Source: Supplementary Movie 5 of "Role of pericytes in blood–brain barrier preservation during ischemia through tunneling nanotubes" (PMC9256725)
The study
The authors co-culture human brain pericytes, endothelial cells and astrocytes and ask whether, and by what routes, the cells exchange organelles, in normal conditions and after stress.

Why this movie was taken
It belongs to the basic description of untreated pericyte-astrocyte co-cultures (Movies 3-7 are cited together, up to 24 h after seeding; the exact time after seeding and figure panel of this one are unsure). Before mixing, pericytes were loaded with MitoTracker Deep Red (red, mitochondria; uptake depends on membrane potential) and astrocytes with CellMask Orange (shown blue, plasma membrane; within hours the dye is internalised into vesicles). Grey appears to be transmitted light. Live widefield fluorescence, single panel, 106 frames about 8 s apart, printed clock 0 to 13 min 54 s. Scale bar 25 µm. The last frame shows no colour, only grey; the reason is not stated, so do not read it as loss of label.

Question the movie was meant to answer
Does the red mitochondrial label change position within or between the two cell types during the recording, and if so, where and how?

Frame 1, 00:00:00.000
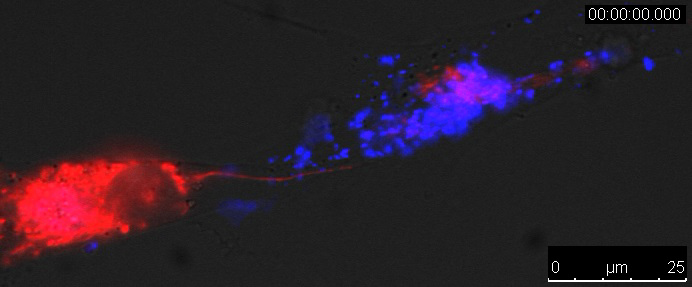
Two cell types that flank the capillary endothelium share this dish: a pericyte with MitoTracker-loaded mitochondria and an astrocyte whose CellMask dye, first put on its plasma membrane, now sits mostly in vesicles around the cell centre, as expected after hours of endocytosis. Cells normally move mitochondria along microtubules with kinesin and dynein; in other co-cultures, mitochondria also pass between cells through tunnelling nanotubes or in shed vesicles. The movie asks whether either kind of movement occurs here within 14 minutes.

The pericyte's mitochondria crowd one side of its nucleus, with a thinner rim facing the astrocyte, and their strong label suggests they were polarised when loaded. From that rim a MitoTracker-positive strand runs nearly 30 µm to the edge of the astrocyte's vesicle field, its outermost 2 µm already a separate piece. In transmitted light the pericyte's front tapers as a broad sheet to the astrocyte's margin, and the strand follows its upper edge, so it is probably a row of stretched mitochondria inside that sheet rather than a free nanotube. Whether the sheet opens into the astrocyte, touches it or overlaps it cannot be judged.

Weaker MitoTracker signal already lies among the astrocyte's vesicles and along its far process. It may be mitochondria received earlier, but an overlapping process or dye alone would look similar; MitoTracker Deep Red passes from astrocytes to neurons without mitochondria (PMC13030966). CellMask overlapping the pericyte is equally ambiguous.

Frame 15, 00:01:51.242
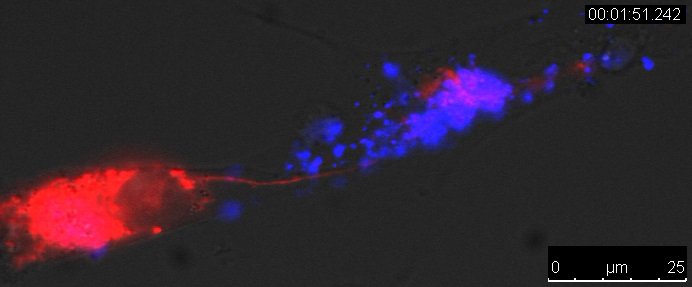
The pericyte is already moving mitochondria toward the astrocyte inside its front, although no MitoTracker-positive body is seen crossing into the astrocyte. The separate outermost piece of the strand advances nearly 5 µm by about 0:56, most of it in the first half minute, at roughly 0.1 µm/s, then stops beside a CellMask vesicle at the astrocyte's edge. The cell body moves much less in that time, so microtubule transport is likely, although a shift of focus along a fixed mitochondrion is hard to exclude.

The cell body also advances roughly 2 µm toward the astrocyte, and the straggling mitochondria on the far side partly draw in, suggesting slow migration or actomyosin contraction. One round mitochondrion, or a small clump, travels about 6 µm along the cell's lower margin past the nucleus, further than the cell body itself, so it is probably also being transported.

The astrocyte's CellMask vesicles reshuffle from frame to frame, consistent with active endosomal traffic, whereas the MitoTracker patches among them largely hold their places.

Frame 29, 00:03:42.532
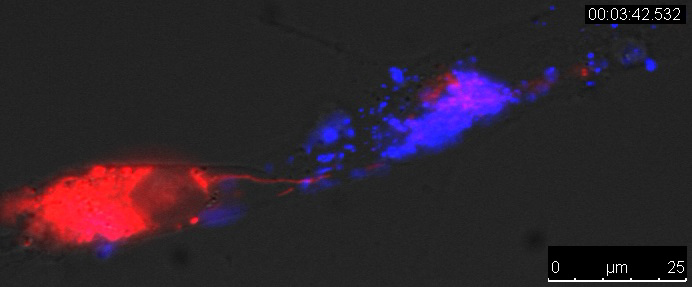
The pericyte sends another mitochondrion toward the astrocyte, though transfer is not shown. A MitoTracker-positive rod about 3 µm long shows beside the pericyte's front mitochondria at 2:15 and lies about 5 µm ahead by 2:31, so it probably left that pool, although one frame between leaves the identity open. It then advances about 5 µm in roughly 70 s, fastest between 2:47 and 3:27, and slows beside the astrocyte's nearest vesicles. This move-and-pause pattern fits kinesin-driven transport along microtubules. The rod travels between the strand and the lower border of the pericyte's broad front, so both probably lie in the same sheet.

The strand's fainter outer stretch disappears from about 2:39, leaving a gap of some 6 µm before the body parked at the astrocyte's edge. That body was already separate, so the gap need not mean a new fission; intervening mitochondria may have moved back or left focus.

The round mitochondrion jumps about 4 µm within 16 s, then mostly keeps pace with the cell. The pericyte's nucleus and mitochondrial mass advance another 3 µm or so, supporting slow migration or contraction. MitoTracker patches within the astrocyte's field barely move.

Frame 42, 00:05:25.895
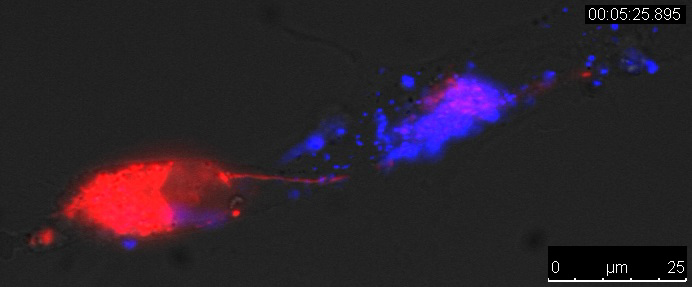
The pericyte is pulling its rear toward the astrocyte, speeding up after about 4:30. Its nucleus advances about 5 µm while the scattered rear mitochondria draw in and one clump, about 4 µm across, stays behind. Detachment of a rear adhesion followed by actomyosin recoil would explain this. The clump may remain in a thin tail or be shed in a membrane-bound fragment; this is loss at the rear, not transfer.

The mitochondrial rod meets the strand at about 3:50, lies beside it as a second prong by 4:14, and is indistinguishable from it by 4:38, consistent with alignment or fusion. From 5:10 a short piece leads the strand's tip, perhaps the same rod. The tip gains about 4 µm, as much as the strand's base, so the advancing pericyte may simply be carrying it along. A gap of about 5 µm still separates it from the MitoTracker body parked at the edge of the astrocyte's vesicle cluster, which barely moves.

The astrocyte is contracting too: the free edge of its side lamella draws in, pulling the base of a thin fibre some 6 µm inward since the start. Its MitoTracker patches largely hold position, and no body visibly crosses into them.

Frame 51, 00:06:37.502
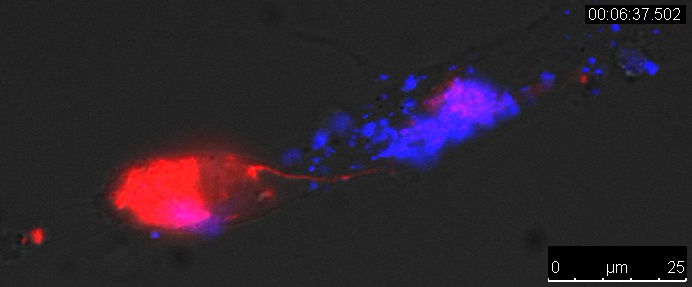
The pericyte keeps hauling its body toward the astrocyte, rear faster than front: its trailing mitochondria move in about 9 µm, the strand's base advances about 5 µm, and the cell becomes more compact. The abandoned clump stays almost put, now about 14 µm behind. Faint lines across the gap look like retraction fibres, supporting rear detachment with actomyosin contraction.

The round mitochondrion probably darts about 6 µm forward within 8 s by 5:33, kinesin-like speed, and is lost from view by 5:49. A similar body appears beside the strand's base at 6:13, but whether it is the same one is unclear.

The strand's tip closes its remaining gap of about 4 µm and by about 6:21 lines up with the MitoTracker body parked at the astrocyte's vesicle cluster. The strand's base advances as far, so the moving cell may have carried it there. The line still has short breaks, so it is probably several mitochondria in a row. Transfer remains unshown.

The astrocyte's vesicles spread toward the pericyte. A CellMask spot at the pericyte's lower margin goes forward more slowly than the cell, as if dragged on its surface. A broader CellMask patch, which lay in front of the nucleus until about 4:30, brightens severalfold as the cell body slides past; clustering or a focus change could explain this.

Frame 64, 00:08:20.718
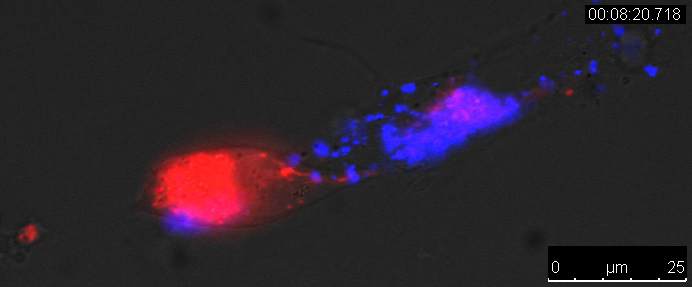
The pericyte is climbing toward an apparently anchored front. Its rear and nucleus advance 6-7 µm, fastest before 7:09, and the strand's base gains about 6 µm. The strand's outermost tip hardly advances, so the strand shortens by roughly a third. Traction on a fixed front plus actomyosin contraction would explain this. Brighter MitoTracker signal creeps about 4 µm outward within the strand after 7:25, so mitochondria may still be moving out inside it. The abandoned clump drifts about 1.5 µm the other way, perhaps recoil of its residual attachment.

CellMask vesicles now lie along the strand and against the pericyte's front, so the cells closely adjoin or overlap, but no mitochondrion visibly crosses. The bright CellMask patch keeps its place on the dish while the pericyte moves past, and so ends at the cell's rear margin. Material stuck beneath the cell, or held on its surface and swept rearward, would both do this.

The astrocyte's side lamella collapses against its body, leaving a straight, taut margin with a thin fibre, so the astrocyte is contracting as well.

In its far process, one MitoTracker spot moves about 3.5 µm toward the vesicle cluster, mostly after 7:25, while neighbouring vesicles move less. This suggests intracellular transport, though its origin remains unknown.

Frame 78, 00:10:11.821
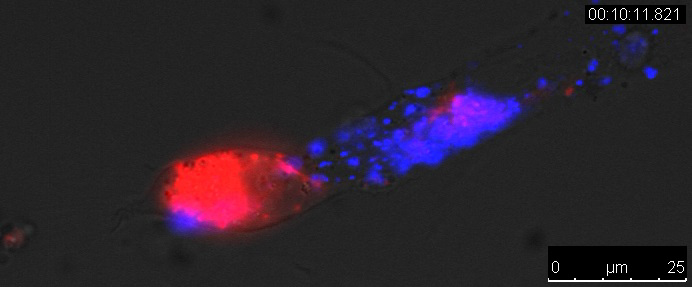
The pericyte's forward haul fades and mitochondria in the outer strand now travel back toward it. Its rear gains about 2 µm by 9:32 and then nearly stops, and the strand's base hardly advances, so tension behind the cell may be largely spent. From about 9:32 thin, ruffled membrane spreads from its tapering tail, so the rear begins to protrude again.

The strand's outer part breaks into short pieces at about 9:08. The brightest slides back some 9 µm to the pericyte's front by 10:04, about 0.15 µm/s, which fits dynein-driven transport or withdrawal of the process. By 10:11 the visible strand measures only about 7 µm. A fainter MitoTracker speck farther out, at the astrocyte's margin, follows more slowly, moving about 3 µm toward the pericyte after 9:40. Both movements run opposite to delivery.

The abandoned clump drifts a further 3 µm or so away and dims, mostly around 9:00-9:16. This supports a loosely held or shed fragment; the dimming may be defocus.

The astrocyte's main vesicle cluster loosens on its pericyte-facing side and vesicles disperse, consistent with outward endosomal transport. CellMask now overlaps the strand's base, which could be stacking or contact. The astrocyte's MitoTracker patches and distant spot stay nearly still.

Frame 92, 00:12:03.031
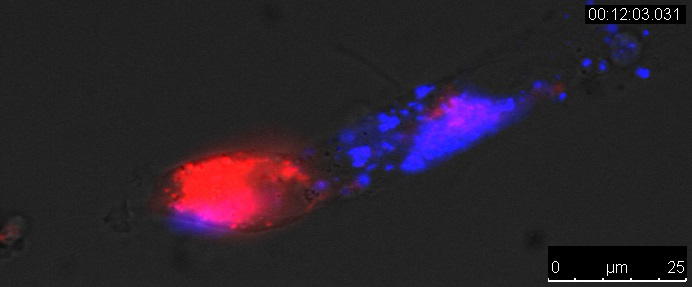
The pericyte has almost stopped hauling itself forward, while its mitochondria redistribute at the front. Its granular body barely moves, but ruffled membrane enlarges behind its tail and a second ruffle opens beside it by about 11:55, so actin protrusion is resuming at the former rear. Mitochondria at the strand's base gather into a thicker clump ahead of the nucleus, consistent with return of mitochondria from the strand or local transport.

A faint MitoTracker thread is visible beyond the front from about 10:20 to 11:07, so a thin mitochondrial link outlasts the withdrawal of the brighter pieces, and part of the shortening was probably a focus effect. The speck farther out moves on toward the pericyte, about 5 µm over this interval, and a CellMask vesicle beside it moves the same way. If it is one body, it is being retrieved or dragged rather than delivered.

The astrocyte's vesicles withdraw from the pericyte's upper front, mostly by 10:51, then line up in rows and gather into larger groups. This reverses their earlier dispersal and suggests inward transport along microtubules, probably by dynein.

The astrocyte's distant MitoTracker spot moves about 2 µm inward, but nearby structures shift similarly, suggesting that the process itself is shortening. No transfer is visible.

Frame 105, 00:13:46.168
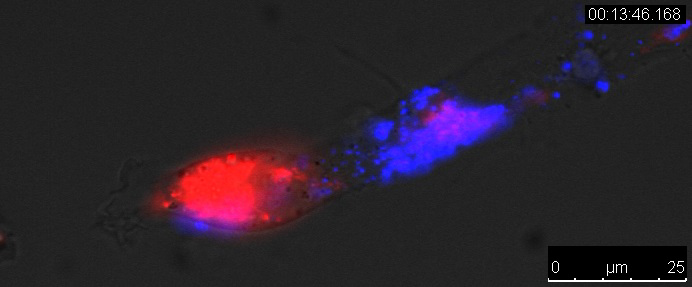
The pericyte stops pulling in its rear and briefly re-extends it. From about 12:19 mitochondria enter a tapered rear extension that reaches about 3 µm by 13:06, then partly draw back by 13:46, while the thin, ruffled membrane beyond it spreads further. A rear protrusion with mitochondria transported or drawn into it would explain this, perhaps as tension toward the astrocyte relaxes. The abandoned clump nearly leaves the field, still moving away.

The astrocyte now shortens its far process. A rounded swelling and its neighbouring CellMask vesicles move together about 7 µm toward the main cluster, roughly half of it by 12:34, then slow. From 12:19 a MitoTracker-positive streak, soon with CellMask, enters the field behind them, probably pulled in with the process; its owner is unknown, and it arrives from the side opposite the pericyte. The main vesicle cluster meanwhile gains about 5 µm toward the pericyte, absorbing larger vesicles nearby, while smaller ones remain scattered between the cells.

The MitoTracker speck between the cells gains another 3 µm or so toward the pericyte by about 12:58, after which only faint MitoTracker threads persist at the pericyte's front. The recording thus shows mitochondria moving within cells, and in both directions along the pericyte's front, but no resolved transfer.

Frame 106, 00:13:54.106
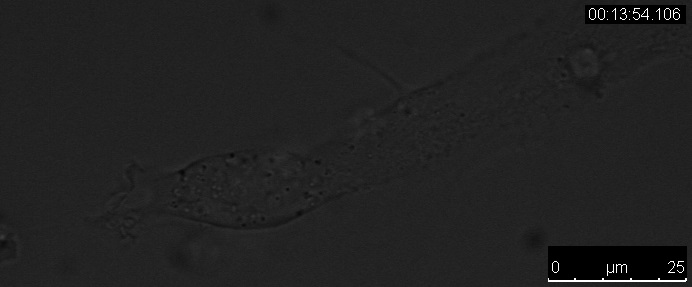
Both cells hold their shape over these last 8 s. This frame carries no MitoTracker or CellMask signal, so it says nothing about mitochondrial position or membrane potential. In transmitted light, the pericyte keeps a smooth, spindle-shaped outline full of small granules, with no obvious blebbing. The ruffled membrane behind it joins the body through a thin, tapering sheet, supporting the earlier reading of a rear protrusion rather than loose debris.

Toward the astrocyte, the pericyte's body runs without a visible border into a granular band roughly 13 µm wide, which reaches past the rounded swelling. The cells therefore closely adjoin or overlap, but transmitted light cannot show whether their membranes are fused or where one cell ends. No isolated narrow bridge is evident between them, which argues against a free-standing nanotube at this moment. The astrocyte's flank is straight and taut, with one thin fibre still pulled out to the side where its lamella used to spread, so it ends narrower than it began. Mitochondrial transfer remains unresolved.

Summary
A MitoTracker-loaded pericyte migrates toward an astrocyte whose CellMask is mostly in vesicles, and reorganises its mitochondria as it goes. At 0:00 a mitochondrial strand spans nearly 30 µm along the pericyte's broad front to the astrocyte's vesicle field. Its detached outer piece advances about 5 µm to the astrocyte's edge by 0:56 and parks there. A rod leaves the front pool at about 2:15, moves roughly 10 µm by 3:42 and merges with the strand by 4:38; a round mitochondrion moves in jumps. From about 4:30 the pericyte pulls in its rear faster, probably by adhesion release and actomyosin contraction, leaving a mitochondrial clump behind, while the astrocyte draws in its side lamella. By 6:21 the strand lines up with the parked body. The pericyte's nucleus has advanced about 20 µm by 8:20, and the strand shortens to about 16 µm. The haul then fades, the strand breaks up, and one piece returns about 9 µm to the pericyte (9:08-10:04), followed by a slower speck. Mitochondria gather at the front by 12:03. The pericyte's rear ruffles from 9:32 and holds mitochondria again from 12:19. The astrocyte's vesicles disperse and regroup, and its far process shortens late. At 13:54 the cells adjoin or overlap, without a visible border.

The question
The movie answers partly. Within the pericyte, the label clearly changes position: with the whole cell (0:00 against 8:20), outward along the front (outer piece 0:00-0:56, rod 2:15-4:22) and back again (9:08-10:04; speck 9:40-12:58). Cell movement explains much of the overall shift, but these bodies move independently of the cell body at about 0.05-0.15 µm/s, so transport along microtubules or movement of the process itself contributes. In the astrocyte's field, most MitoTracker patches stay put; one distant spot moves about 3.5 µm inward before 8:20, and later shifts largely follow the shortening process. Between cells, no resolved mitochondrion crosses, and the last movements at the contact run back toward the pericyte. The patches were already present at 0:00, so earlier transfer, overlap and dye leakage remain possible; MitoTracker Deep Red can pass between cells without mitochondria (PMC13030966). Widefield imaging hides the boundary, so transfer is neither shown nor excluded; 13:54 carries no label.

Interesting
1. The pericyte shortens its strand while the tip holds at the astrocyte's margin (6:21-8:52), as if pulling on an anchor, and once its haul fades the strand's outer mitochondria come back. Confidence is moderate for body-led shortening and for the return, low for anchorage to the astrocyte. Confocal stacks with membrane, actin and microtubule reporters, laser cutting of the front and inhibition of myosin or dynein would test it.

2. The pericyte leaves behind a 3-4 µm mitochondrial clump, which later drifts away. It may be a torn tail or a shed fragment, as in mitocytosis, where migrating cells discard damaged mitochondria in migrasomes, although these usually measure 0.5-3 µm (PMC9023195). Separation is fairly certain, its nature is not. A membrane reporter, tetraspanin-4 and a potential-sensitive dye would help.

3. A CellMask patch lies in front of the pericyte's nucleus at 0:00, slips back several micrometres, then holds its place on the dish while the cell moves past, brightens about fivefold (5:18-7:25) and ends at the rear margin; a small spot is dragged there too. Astrocyte membrane may be swept rearward on the pericyte's surface, or lie beneath it; free dye, debris and focus changes are possible. Confidence is high for the relative movement, low for its cause; a genetically encoded astrocyte membrane reporter with confocal stacks would decide.

